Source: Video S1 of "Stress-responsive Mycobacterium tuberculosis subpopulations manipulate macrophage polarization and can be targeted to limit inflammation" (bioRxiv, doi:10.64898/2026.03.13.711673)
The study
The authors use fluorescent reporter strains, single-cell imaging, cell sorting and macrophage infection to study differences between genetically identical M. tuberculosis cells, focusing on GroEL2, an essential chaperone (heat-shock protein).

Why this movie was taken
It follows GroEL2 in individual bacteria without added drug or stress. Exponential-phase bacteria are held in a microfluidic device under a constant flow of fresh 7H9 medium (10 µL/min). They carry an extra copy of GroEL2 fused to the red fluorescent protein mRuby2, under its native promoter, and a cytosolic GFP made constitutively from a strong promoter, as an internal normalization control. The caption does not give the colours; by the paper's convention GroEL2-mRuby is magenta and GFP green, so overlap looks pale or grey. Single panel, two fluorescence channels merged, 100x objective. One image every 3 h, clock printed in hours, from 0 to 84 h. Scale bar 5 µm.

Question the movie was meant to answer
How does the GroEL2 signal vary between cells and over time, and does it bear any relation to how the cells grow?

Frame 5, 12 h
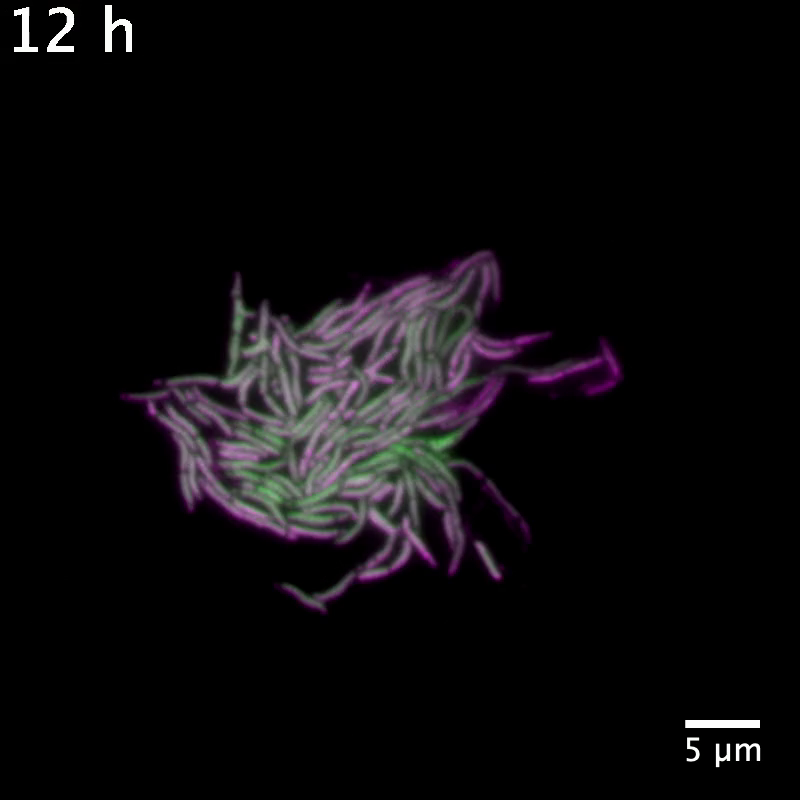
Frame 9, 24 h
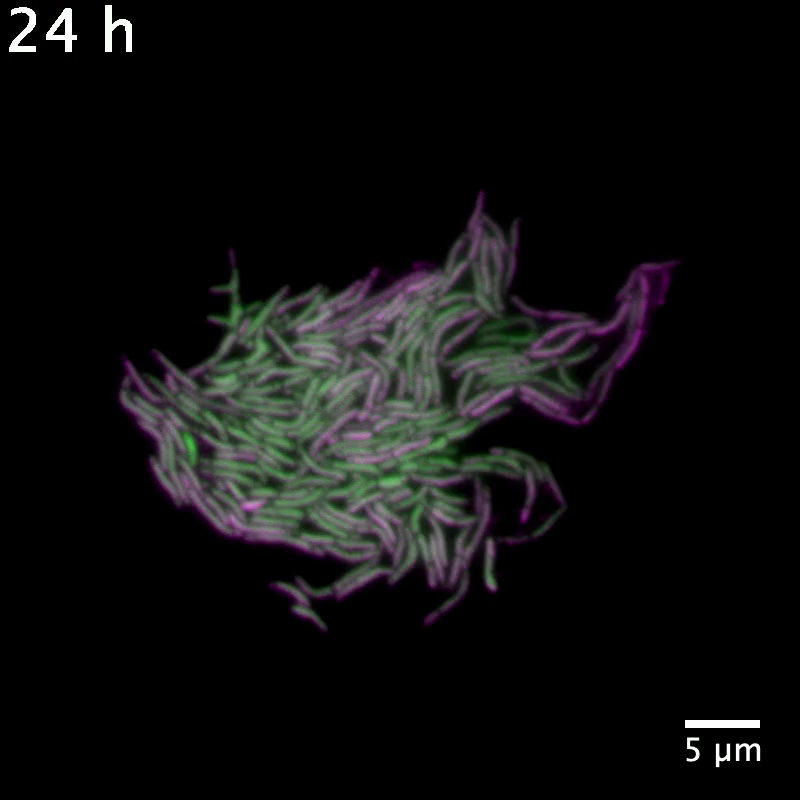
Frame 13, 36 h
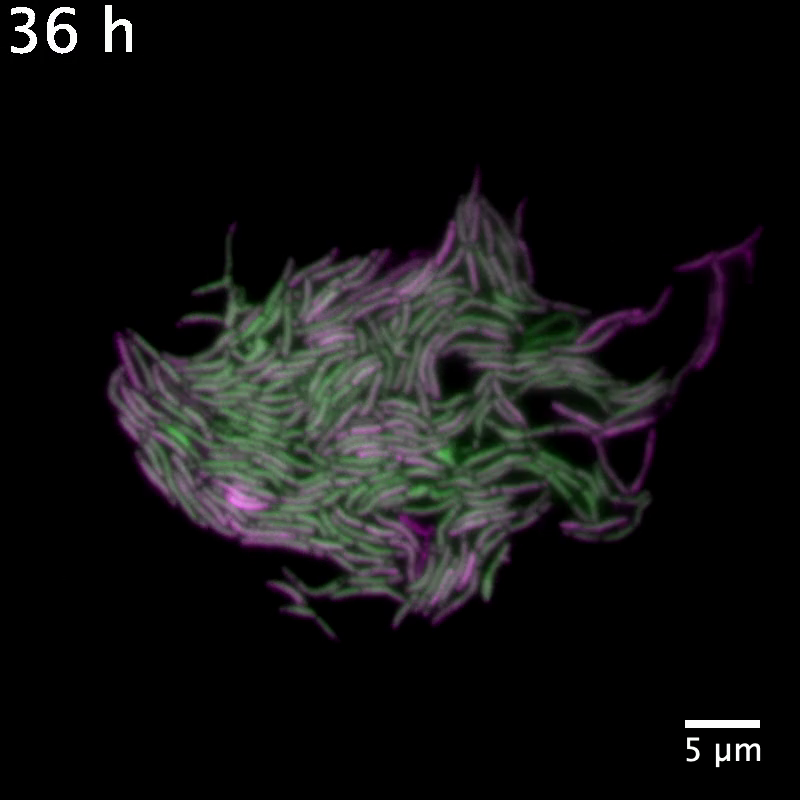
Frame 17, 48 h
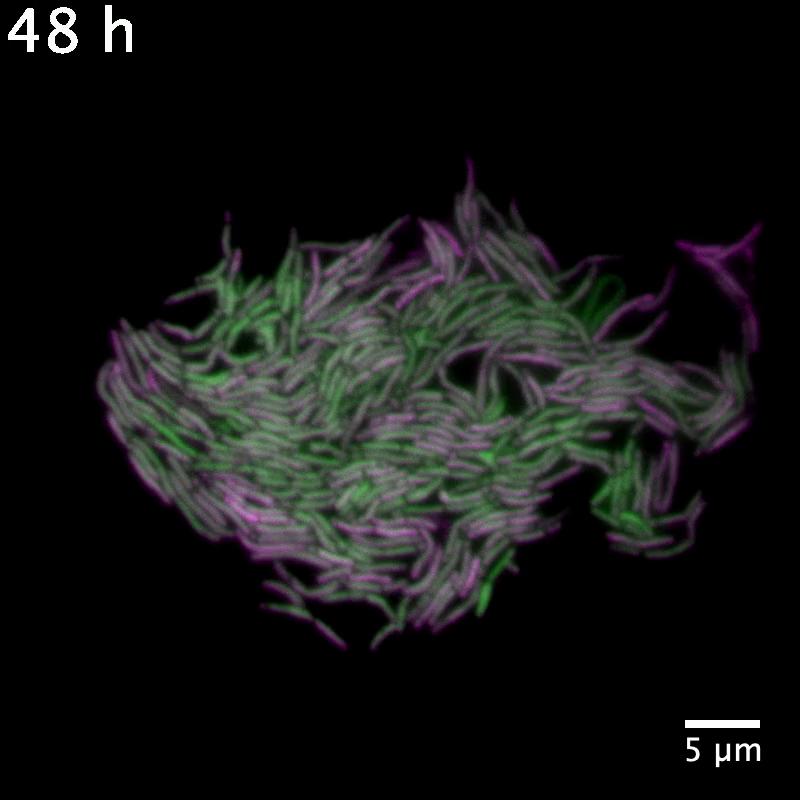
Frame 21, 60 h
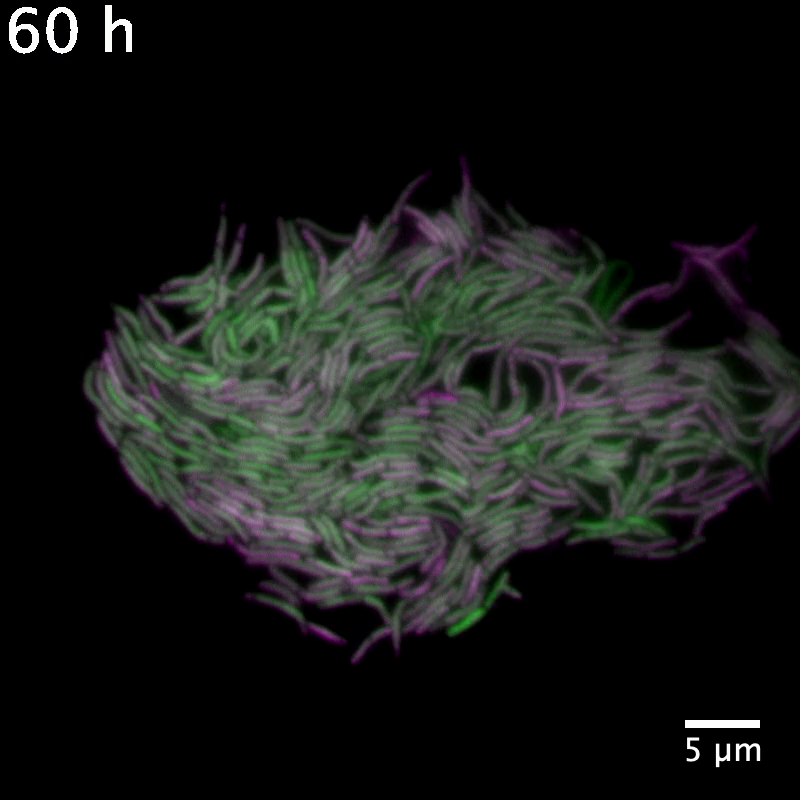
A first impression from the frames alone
A local GroEL2 burst starts in one short segment or rod, becomes a bright patch, then resolves into several moderately enriched rods. Seen: a short, intensely GroEL2-bright segment stands out at 21 h, is larger by 24-27 h, is a patch brighter than any neighbour at 30-36 h, and from about 42 to 60 h gives way to a group of moderately enriched rods. Unlike the GFP-loss events, GroEL2 signal is bright in absolute terms and GFP is still present, so this is the best candidate in the movie for real accumulation without added stress. The small size at onset could mean a focus of GroEL2 on aggregated protein. Inference: a transient chaperone pulse diluted among descendants. Stacked cells separating later could mimic it.

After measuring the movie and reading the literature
Two neighbouring TB bacteria briefly double their chaperone signal
In one unstressed, growing tuberculosis colony, two neighbouring bacteria roughly doubled their signal for the chaperone GroEL2 within about half a day while a control protein did not rise, and the extra signal then faded over about a day within a small cluster of rods.

What could not be tested comes first: the rods' parent could not be traced before 15 h, their growth was not measured, and the movie has no z-stack, phase image or aggregate marker. This is one event, in two rods of one colony.

GroEL2 is an essential chaperone, and the source uses Video S1 to argue that its level is steady within a cell's lifetime though different between cells. The candidate was a bright spot in the lower-left interior.

The spot is real. A short rod that is ordinary at 15 h begins to brighten at 18 h. Its red signal doubles from 100 to 216 display units by 30 h while GFP goes from 142 to 131. Its neighbour stays flat until 21 h, then climbs from 103 to 181 by 30 h as GFP falls from 150 to 135. They make a bright V that fills into a cluster at 33-36 h. An automatic tracker, with tracks not checked one by one, found 1 of 173 points with a comparable GroEL2-only rise over 15-30 h, and it was the second rod; over 21-36 h, 1 of 172, again in the patch. At 36 h the summed excess is about twice the largest of 363 other places.

Some measurements go the other way. At 27 h the patch is still within the range of other places, another red-rich rod is then as large, single 3 h jumps as big occur elsewhere, and later windows each contain one dim point with a similar relative rise. GFP is 1.2 times its surroundings at the peak, so crowding may add there. It does not explain the onset, when GFP fell.

The reader's picture needs one change: a second rod switches on about 6 h after the first, so the patch is not one spreading focus. The signal fills whole rods, so an aggregate focus has no support.

After 36 h the peak fades while the wider-area excess holds, noisily, to about 60 h. A burst followed by dilution fits; bleaching and breakdown are not excluded. Sister origin and cause are inferred or unknown.

The paper calls expression relatively stable; in Fig. 4B, among 148 traces, one visibly climbs, by about a quarter. This event is an exception, not a contradiction. Video S2 cannot test it.

Spontaneous multi-generation RpoS pulses are known in E. coli, heat-shock output clusters by sublineage there, and mycobacterial DnaK was seen as foci. This is a new case of a known kind. Raw single-channel and phase images, tracked at shorter intervals or in z, would decide it.

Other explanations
1. Stacked or tilted rods of ordinary composition, separating later: about 8%. Overlap should raise green in the colony ratio, yet green fell in both rods during onset. Green reaches 1.2x by 36 h, so crowding may add to the peak. 2. A red-rich rod sliding in from the colony edge: about 10%. Onset is followed in rods already visible in green, but 3 h gaps leave room. 3. Focus offset between colours: about 5%. Integrated excess, less sensitive to focus, rises strongly and lasts over 30 h. 4. GFP loss: excluded as main cause; red rises in absolute units and green drops only about 10%. 5. A focus on aggregated protein: about 7%; the signal is rod-shaped, but widefield cannot rule out a diffuse aggregate. 6. Behaviour of the extra fused copy (accumulation, slow mRuby2 maturation) rather than native GroEL2: cannot be told from the movie. 7. Chroma compression: too small; the patch is many pixels wide and lasts more than ten frames.

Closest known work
Nearest: PMC6297224 (opened), E. coli in steady growth shows stochastic RpoS activity pulses lasting several generations in a small fraction of lineages. Same: spontaneous, transient, multi-generation rise of a stress-linked reporter without stress. Differs: sigma-factor activity, another species, linked to slow growth, many lineages. What is left as new: a GroEL2 fusion in M. tuberculosis, 1 event in 2 neighbouring rods. PMC3527273 (opened): E. coli ibpA heat-shock reporter clusters in sublineages after streptomycin, autocorrelation half-life about one generation unstressed. Same: lineage-clustered heat-shock output. Differs: promoter reporter, induced. PMC4109909 (opened): mycobacterial DnaK-mCitrine forms dynamic foci in unstressed cells and persistent aggregate foci kept from growing daughters. Same: mycobacterial chaperone imaged live. Differs: sub-cellular foci, not a whole-rod rise. PMC10431680, PMC7031267 (abstracts only): sigma-B pulsing in Bacillus. ClpB patches in M. tuberculosis (Vaubourgeix 2015) known only through the source's citation. Ten searches found no report of spontaneous GroEL2 bursts in M. tuberculosis, in openly licensed titles and abstracts only.

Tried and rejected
Display rescaling (ring red steady), clipping, duplicated frames, global brightening (median red falls), GFP loss and stacking of ordinary rods. A flow-based map of 3 h ratio changes did not single out the onset: larger single steps occur elsewhere in most intervals; the site was in the top five for four successive intervals, 15-27 h. At 27 h the patch alone did not exceed the ellipse null. The small ellipse suggested loss of signal; the wider one shows spreading, but noisily (55k at 48 h, 85k at 54 h). The excess over k*green is negative at 18 h, so that measure has an offset. Tracing before 15 h failed. Growth of the rods was not measured.

